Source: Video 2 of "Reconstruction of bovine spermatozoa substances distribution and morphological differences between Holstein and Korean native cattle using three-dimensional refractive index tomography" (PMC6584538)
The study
The authors use label-free holotomography (optical diffraction tomography, which maps refractive index in 3D) to image single sperm from cattle, pig and mouse, and measure the shape and contents of bull sperm from two breeds, Holstein and Korean native cattle.

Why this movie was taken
It is one of six movies of live sperm watched on the same instrument (HT-1H, off-axis interferometer). No dye or fluorescent marker is used; the picture is greyscale. It looks like a screen recording of the instrument's live camera view, so fine diagonal stripes are probably interference fringes. A screen-recorder control bar, a mouse pointer with a yellow disc and a small central cross are on-screen software items, not sample. Single panel. The caption does not give the species; it is probably bovine, as in Video 1. Bull sperm were from frozen semen, separated with Percoll, washed and placed in a drop of PBS on glass. Breed, frame interval and scale are not stated, and no clock or scale bar is visible.

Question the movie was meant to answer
How does a live sperm move, and does its movement look normal?

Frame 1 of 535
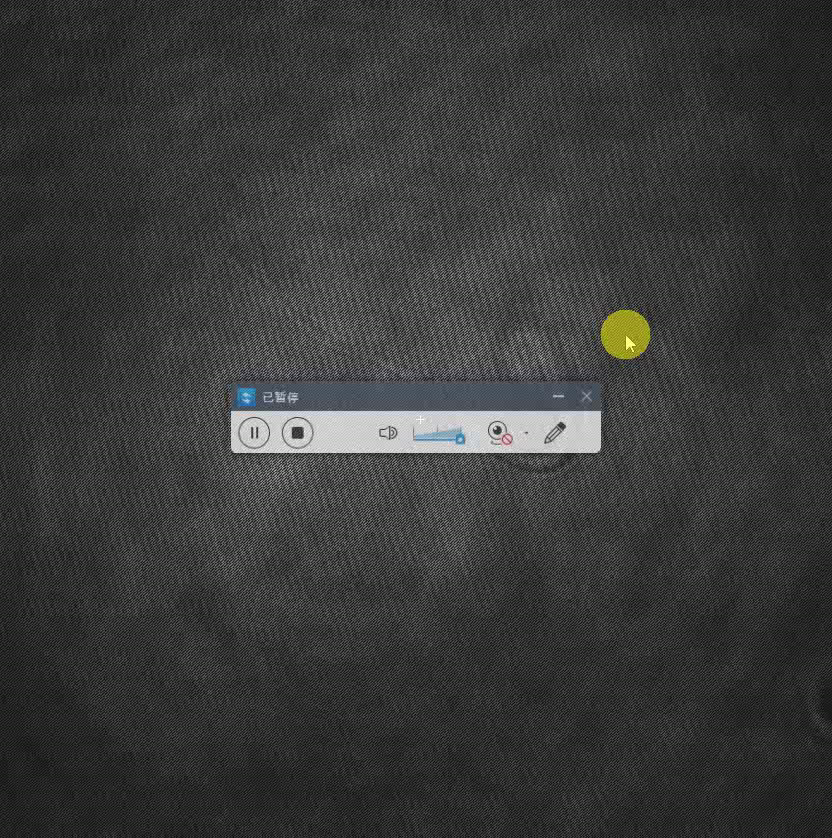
A mammalian sperm, probably from a bull, is a cell reduced to a motor and a cargo. Its flattened head holds tightly packed DNA under an acrosome, its midpiece wraps mitochondria around the base of the flagellum, and its long tail contains the 9+2 axoneme. From other work, dynein arms hydrolyse ATP to slide neighbouring microtubule doublets, and the axoneme's anchoring turns sliding into bends that travel toward the tip and push the cell forward. The head normally swings from side to side in response, and often rolls. Dense chromatin and protein raise the refractive index above that of PBS, so the cell can be seen without dye. The movie asks whether this motor still drives a normal beat after freezing, thawing and washing; PBS supplies no sugar, so the cell probably relies on internal reserves.

At this moment no complete sperm can be identified. A smooth, curved rim emerges on one side of the recorder bar and a fainter rounded end on the other, so one cell probably lies across it with its middle hidden; either end could be a head or a bent flagellum, perhaps out of focus. A second faint curve at the field's edge may be another cell. A single frame cannot show whether either is alive, swimming or stuck to the glass.

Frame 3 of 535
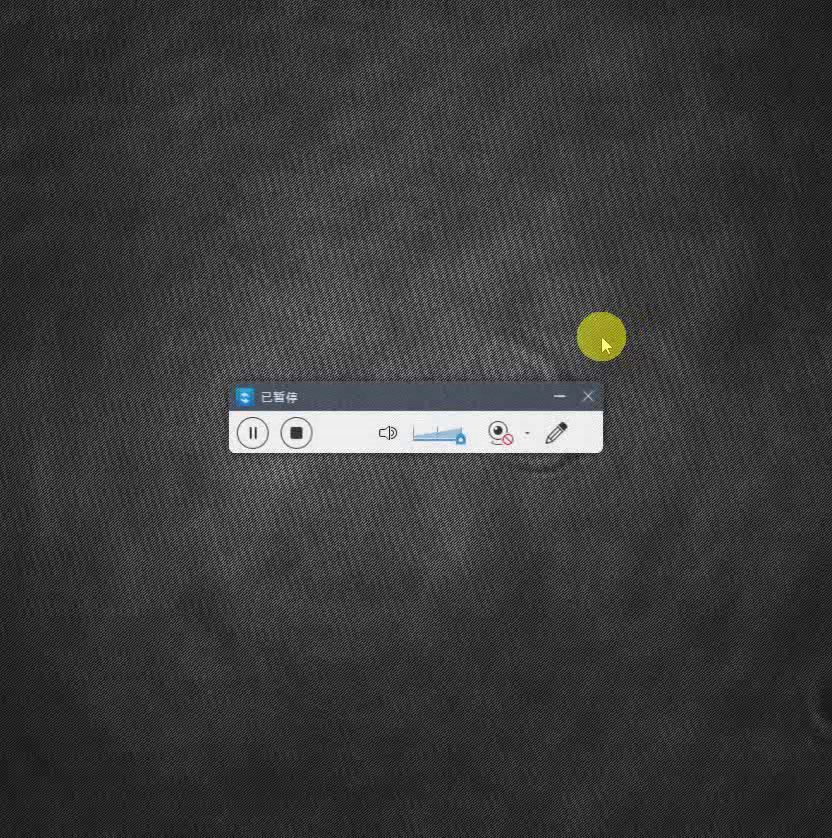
The cell partly hidden by the recorder bar is probably alive, because one end of it changes pose. Its faint rounded end broadens and tilts into an open arc in a single step between consecutive frames, while the rim on the opposite side of the bar stays almost in place. That combination suggests that one part of the cell swings while the other hardly travels, perhaps because it is held to the glass. In other sperm, dynein-driven bends sweep the tail sideways many times a second, so one recorded frame could catch a new phase of the stroke.

The join between arc and rim is hidden, so the arc could be tail, or an edge of a head that rolled or shifted focus. One change shows neither a rhythm nor a propagating wave, so normal beating cannot be judged yet. The possible second cell at the field's edge does not visibly move.

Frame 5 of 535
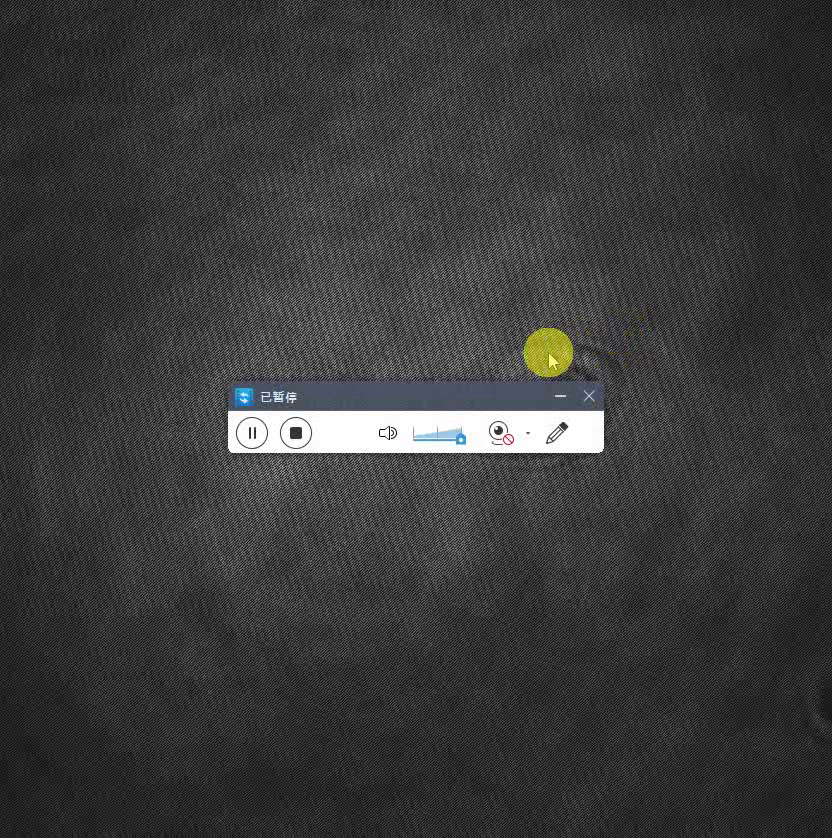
The partly hidden cell keeps moving, and the movement now involves more than one part of its outline. Over two successive frames, the upper arc shifts sideways past the end of the recorder bar, while the rim on the opposite side fades to a faint trace. The stationary curve at the field's edge argues against drift of the stage or fluid, so the force probably comes from the cell's own flagellum.

Because both edges changed, my suggestion of a head fixed in place is weaker: the head may be swinging, rolling or starting to travel. In swimming sperm, each tail bend pushes sideways on the fluid and the head recoils; rolling would also change how the flattened head refracts light, which could account for the fading rim. A tail loop sweeping past, or a cell tilting out of focus, would look similar. The arc has moved one way so far, without a return stroke, so neither a beat nor forward swimming is established.

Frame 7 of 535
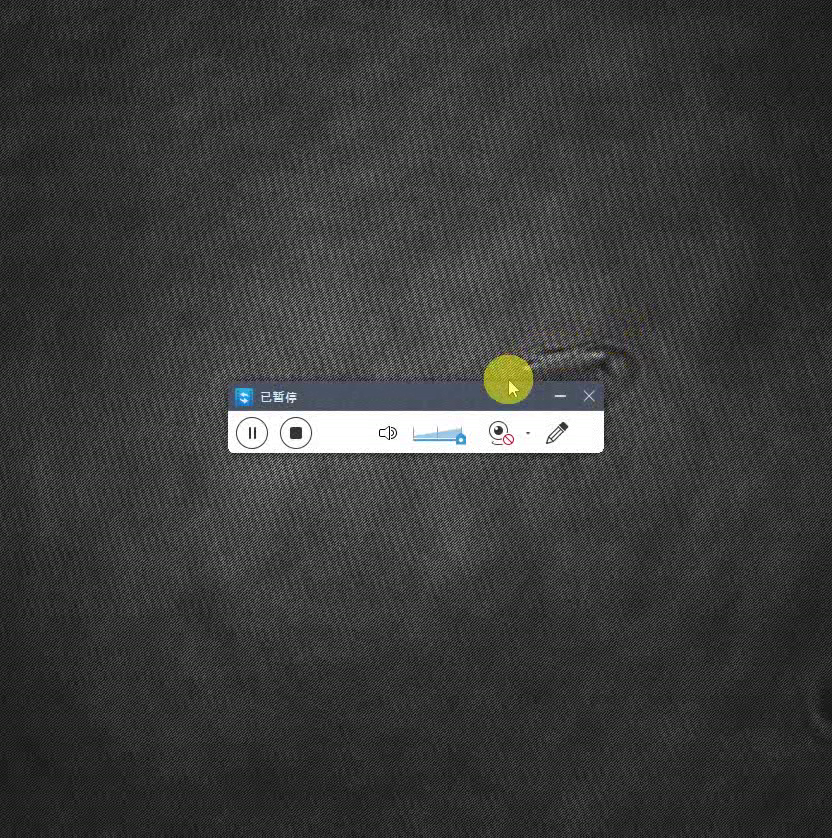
The sperm continues to move, and a compact, sharply outlined part of it now comes into view: a narrow rod that ends in a tight hook, where before there was only a loose arc. The trace on the other side of the bar, already faint, disappears over the same two frames, so the broad outline has become slender. One reading is that the cell rolls: a bull sperm head is flattened like a paddle, so it looks wide face-on and thin edge-on, and edge-on light crosses more dense chromatin, which strengthens contrast. The other is that a bent tail, perhaps its thick midpiece, straightens and rises into focus, with the hook marking a remaining bend.

The pointer has also moved off part of the rod, so its apparent length is not all new. Both readings weaken the fixed-head idea further, though a tethered cell could still roll. The curve at the field's edge stays put, which again argues against drift. Neither a return stroke nor net forward travel is visible yet.

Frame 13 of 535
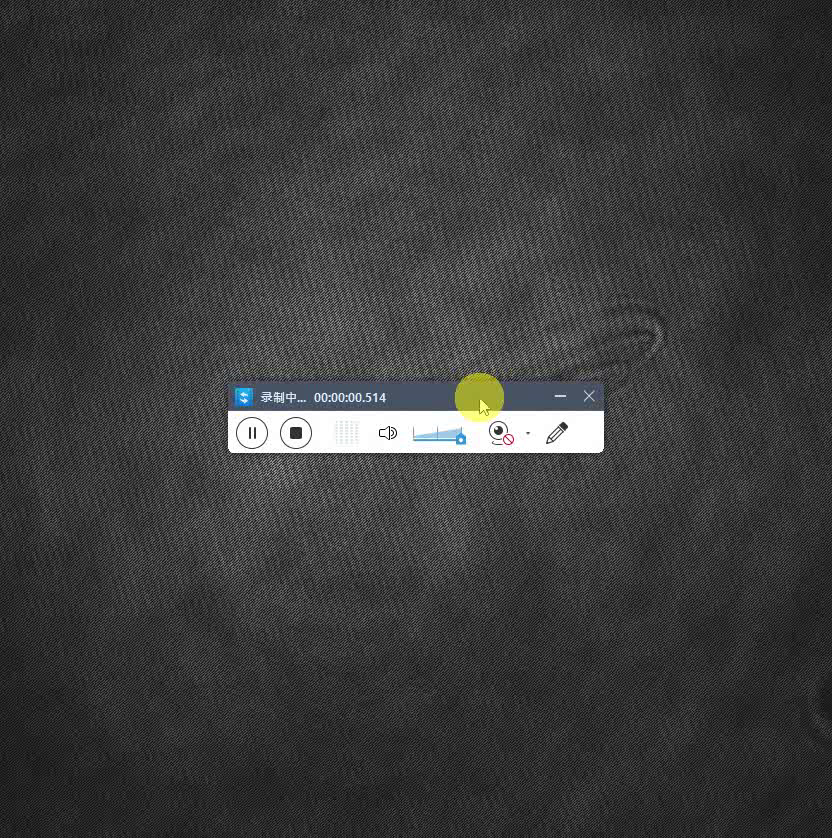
The sperm swings to a new heading and rolls, and its closed leading end now looks like a bend rather than the front of a head. The cell pivots away from the recorder bar, narrows to a thin blade with a small bright tip, then broadens into a pale hairpin: two limbs run back from one rounded end with a gap between them. A cell folded on itself gives this sequence as it turns from edge-on to broadside, with the bright tip marking where the bend lies along the light path. A flattened head passing from edge-on to face-on could look similar, but it should not show a separate limb beside it.

In other work, progressive bull sperm roll frequently as they swim (PMC8387022). Here a change of focus could add to the paling. The tip advances only slightly while the rear of the cell stays hidden, so pivoting and forward swimming cannot be separated. The recorder's timer appears already reading about half a second and then stays there, so it gives no roll rate.

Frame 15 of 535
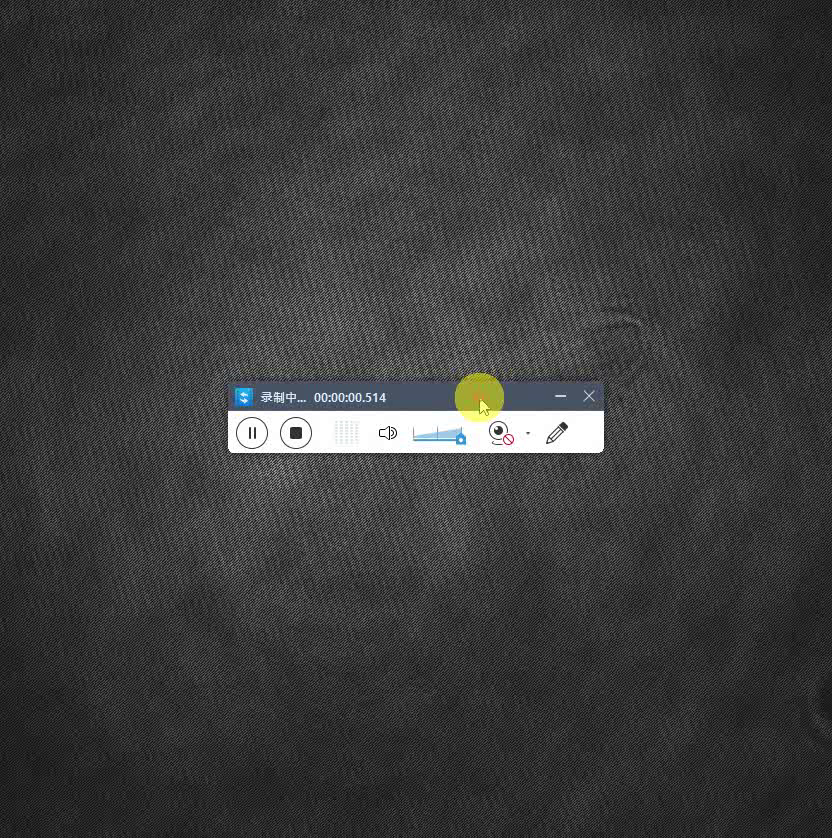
The sperm is probably still turning, but this step adds little. Its hairpin outline weakens to a short arc around the bend, and the two limbs running back toward the hidden part have nearly gone. A folded cell that tilts or leaves the focal plane would pale in this way. However, the picture repeats unchanged in the first of the two frames and is only patchily refreshed in the second, so some of the loss is video compression and should not be read as a stroke.

The brightest part of the rim lies slightly back from where the tip was, which may only mean that a different part of the bend is catching the light. The curve at the field's edge is unchanged, so a shift of focus across the whole field is less likely. Neither forward swimming nor a repeated stroke can be judged.

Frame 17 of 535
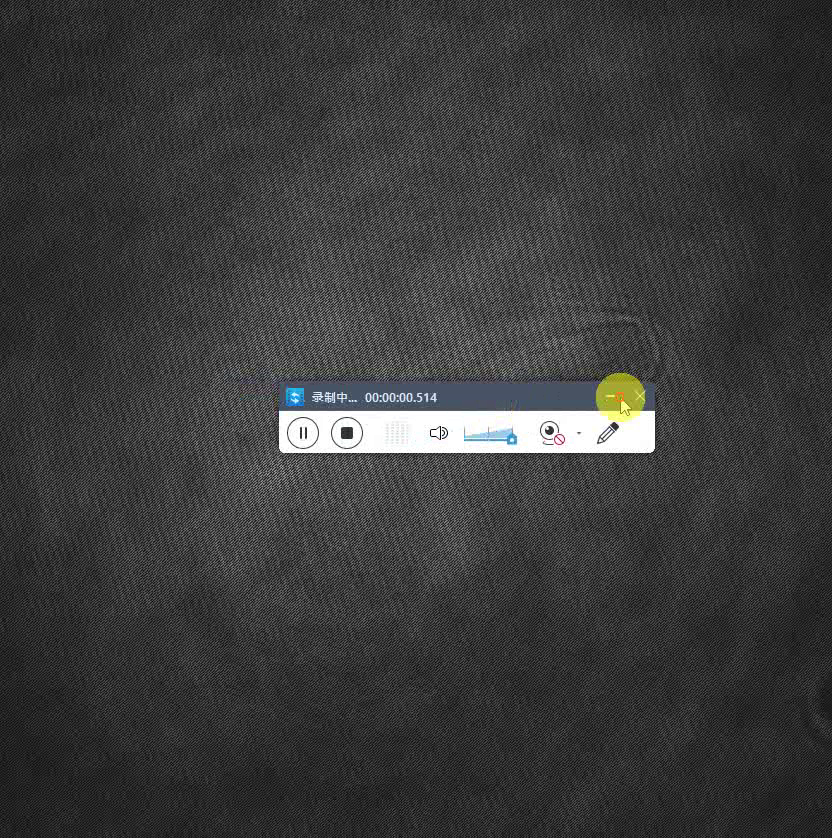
The sperm's folded form returns in clearer view. In one frame step the short arc becomes a smooth, rounded bend with a long, thin limb running far back from it on one side and a short limb turning under the recorder bar on the other. The long limb is much too thin and extended for a head; it is probably the midpiece and tail trailing behind, with the head hidden under the bar at the end of the short limb.

The bend now lies beyond the earlier arc, so the cell may have advanced with the bend in front, although part of that shift may be outline coming back into view. A flagellar stroke with an out-of-plane component could tilt the cell this way. The outline does not change in the next frame even though the recorder bar moves, so that hold reflects slow refresh of the camera view, and no beat rhythm can be read from it.

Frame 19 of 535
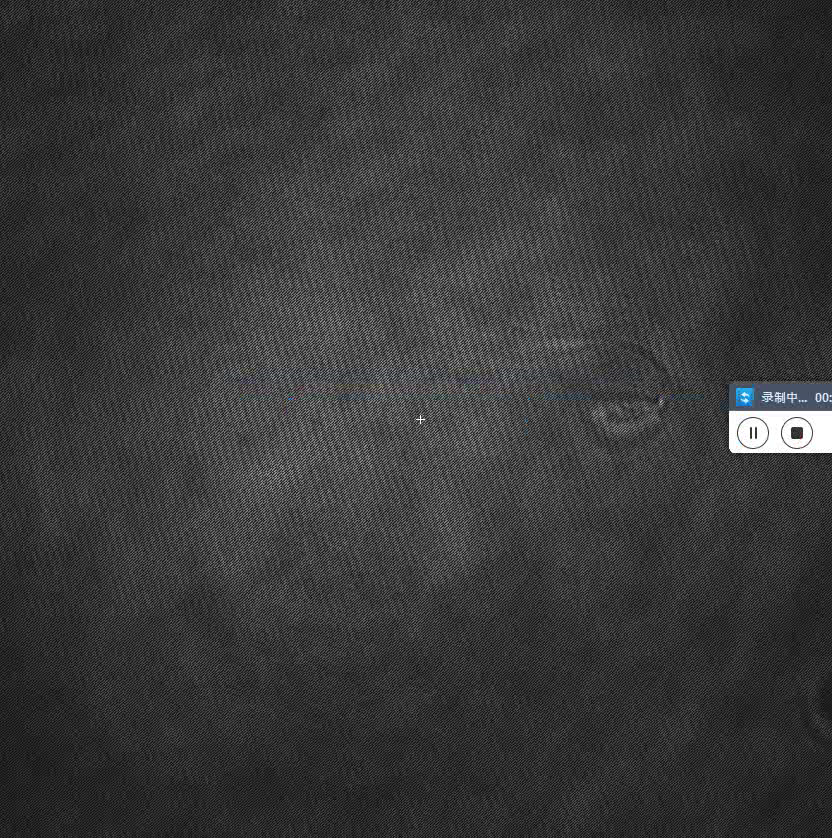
The sperm's head comes into view, folded back beside its own tail. With the recorder bar moved aside, a compact oval body lies where the short limb had been hidden, and from a small bright spot at its end the flagellum arcs around and runs back past it as a thin trailing line. The oval is therefore probably the dense head, and the arc a sharp bend close behind the neck. Whether this is a passing stroke or a fixed deformity cannot be told from one view.

The outline is unchanged for one frame, then the long limb drops toward the head in the next, the reverse of its earlier swing away. This may be a return stroke, as expected if dynein activity alternates between opposite sides of the axoneme, but one reversal is not a rhythm. The head was probably covered rather than newly arrived. Forward swimming is still not visible.

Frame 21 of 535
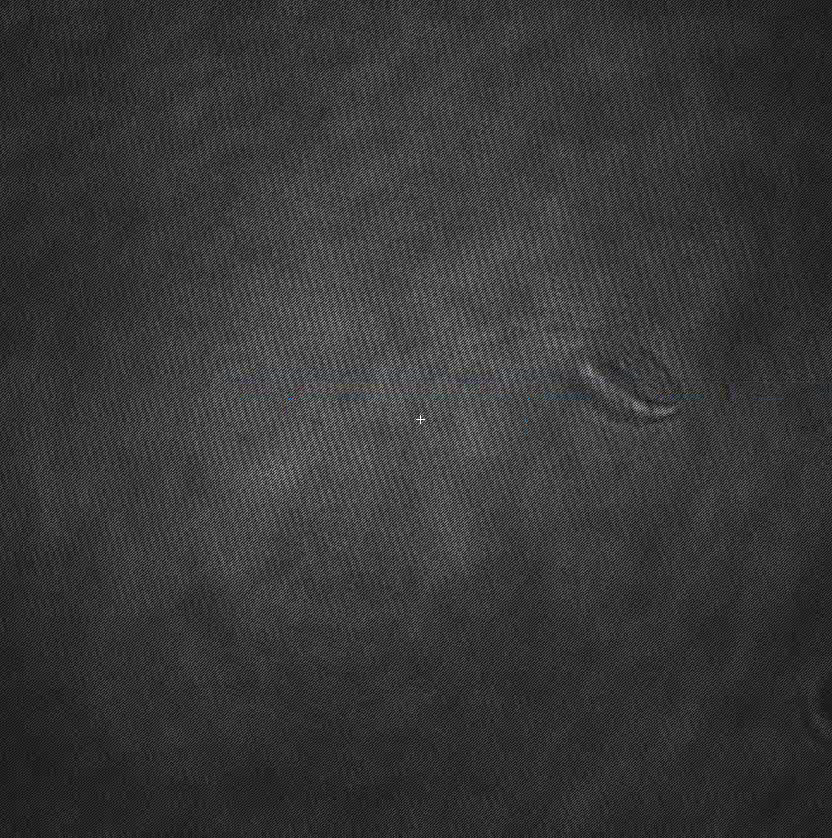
The sperm rolls into a more side-on pose, with its tail still bent round its head. The head becomes a compact oval about twice as long as wide, as expected for a bull sperm, and one long edge brightens while the other stays faint, so the paddle probably lies oblique to the focal plane. The flagellum remains as a thin arc that joins the bright end of the oval and trails back beyond it, closer to the head than before.

The bright end is thus the bend, and the opposite end is the free tip of the head. A three-dimensional beat could turn the cell this way. The whole outline stays close to its earlier place, so the cell turns more than it travels in this step. The picture is unchanged in the first of the two frames while the recorder bar moves, so the timing of these steps follows the camera refresh and no beat rate can be read.

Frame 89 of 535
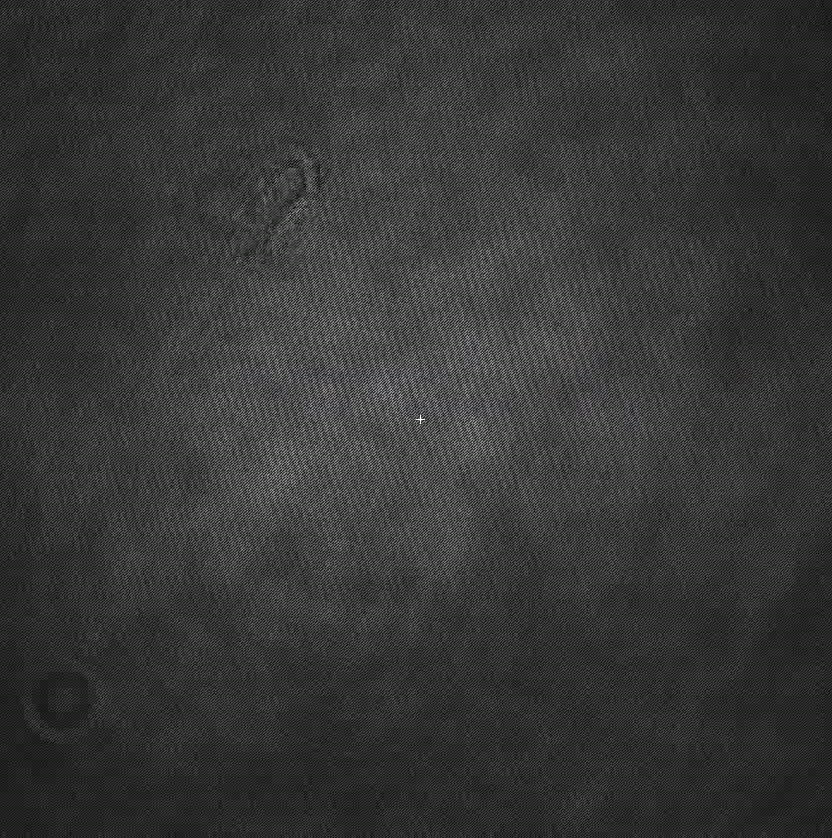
The sperm swims with its head folded back and the bend in front. When it lies broadside, an oval head sits beside a tight U-turn of the flagellum, and a thin tail trails almost straight behind for four to five head lengths. Seen edge-on the same cell is a sharp blade with a small bright knob at its leading end, where the bend is viewed along its length. One rigid hook turning about its path explains both views.

The cell advances about five head lengths past a ring-shaped body. A second ring keeps its spacing from the first while both slide across the field, so the rings are passive and their motion is stage movement; bulk flow should have carried the sperm along too. The displacement is best explained by thrust from the part of the flagellum behind the bend.

The front does not run straight: it swings between the same two headings about every 26 recorded frames, giving a zigzag that fits rolling or a corkscrew path. The tail's own faster wave is not resolved. In the last few frames the outline breaks into texture, which is video residue.

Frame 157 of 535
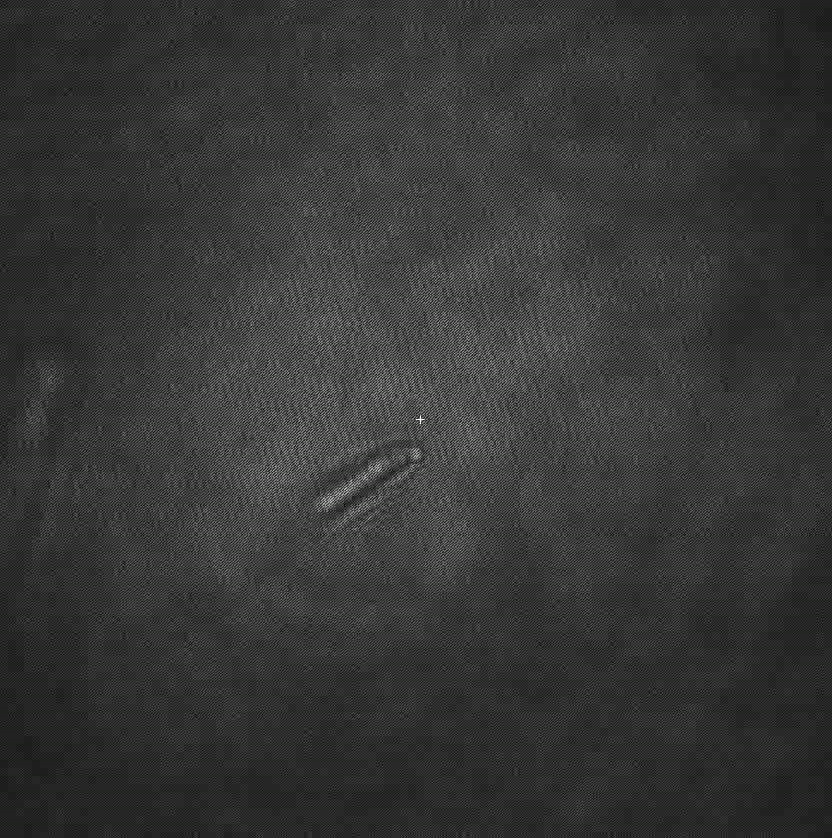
The hook-shaped sperm keeps swimming bend-first along a regular zigzag. Its form is clear midway: a head and a short stretch of midpiece lie on one side of a tight turn, and the rest of the flagellum runs back on the other as a fine line. The same fold is seen in successive views from opposite phases of the swing, so it is a lasting bend of this cell and not a wave passing along the tail. It resembles a reflexed midpiece, a common bull sperm defect; cold or osmotic stress during processing is one possible cause.

A blurred, elongated body, perhaps a second sperm, keeps its orientation, and its jumps match stage moves. Measured against it, the swimmer's front goes one to two head lengths in each half-swing, alternately to one side and ahead, and it keeps doing so when its outline is palest. The heading returns about every 26 recorded frames, as in the interval before. Thrust from the tail behind the bend is therefore still strong, while the folded head end is carried round like a stiff hook. The tail's wave itself is not resolved.

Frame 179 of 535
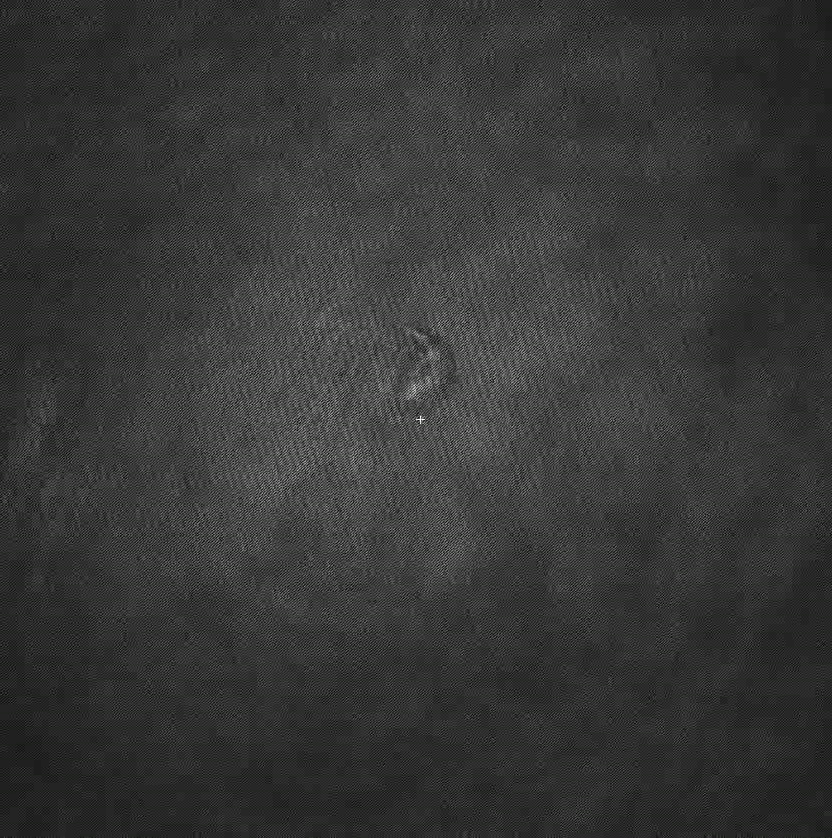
The sperm makes another swing of its zigzag with the bend leading. It turns from one heading to the other and gains about one blade-length while the blurred reference body holds still, so flagellar thrust best explains the step. The narrow blade, with a bright knob in front, then opens almost in place into a hook as the cell rolls from edge-on to broadside, and the rest of the flagellum shows as faint lines running straight back from the hook.

The knob and the hook mark the same site, the fold in the midpiece, and it leads throughout; the head points backward. In mice lacking the outer-dense-fibre protein ODF4, hairpin sperm have an immotile midpiece and a beating principal piece, and also travel with the head behind (PMC9941515). A similar division of labour is likely here, although the beating part is not resolved.

The cell ends as a compact crescent, tilted and foreshortened. A stage move begins at the same time, so this last shift cannot be credited to swimming. The fading before the turn is mainly video residue.

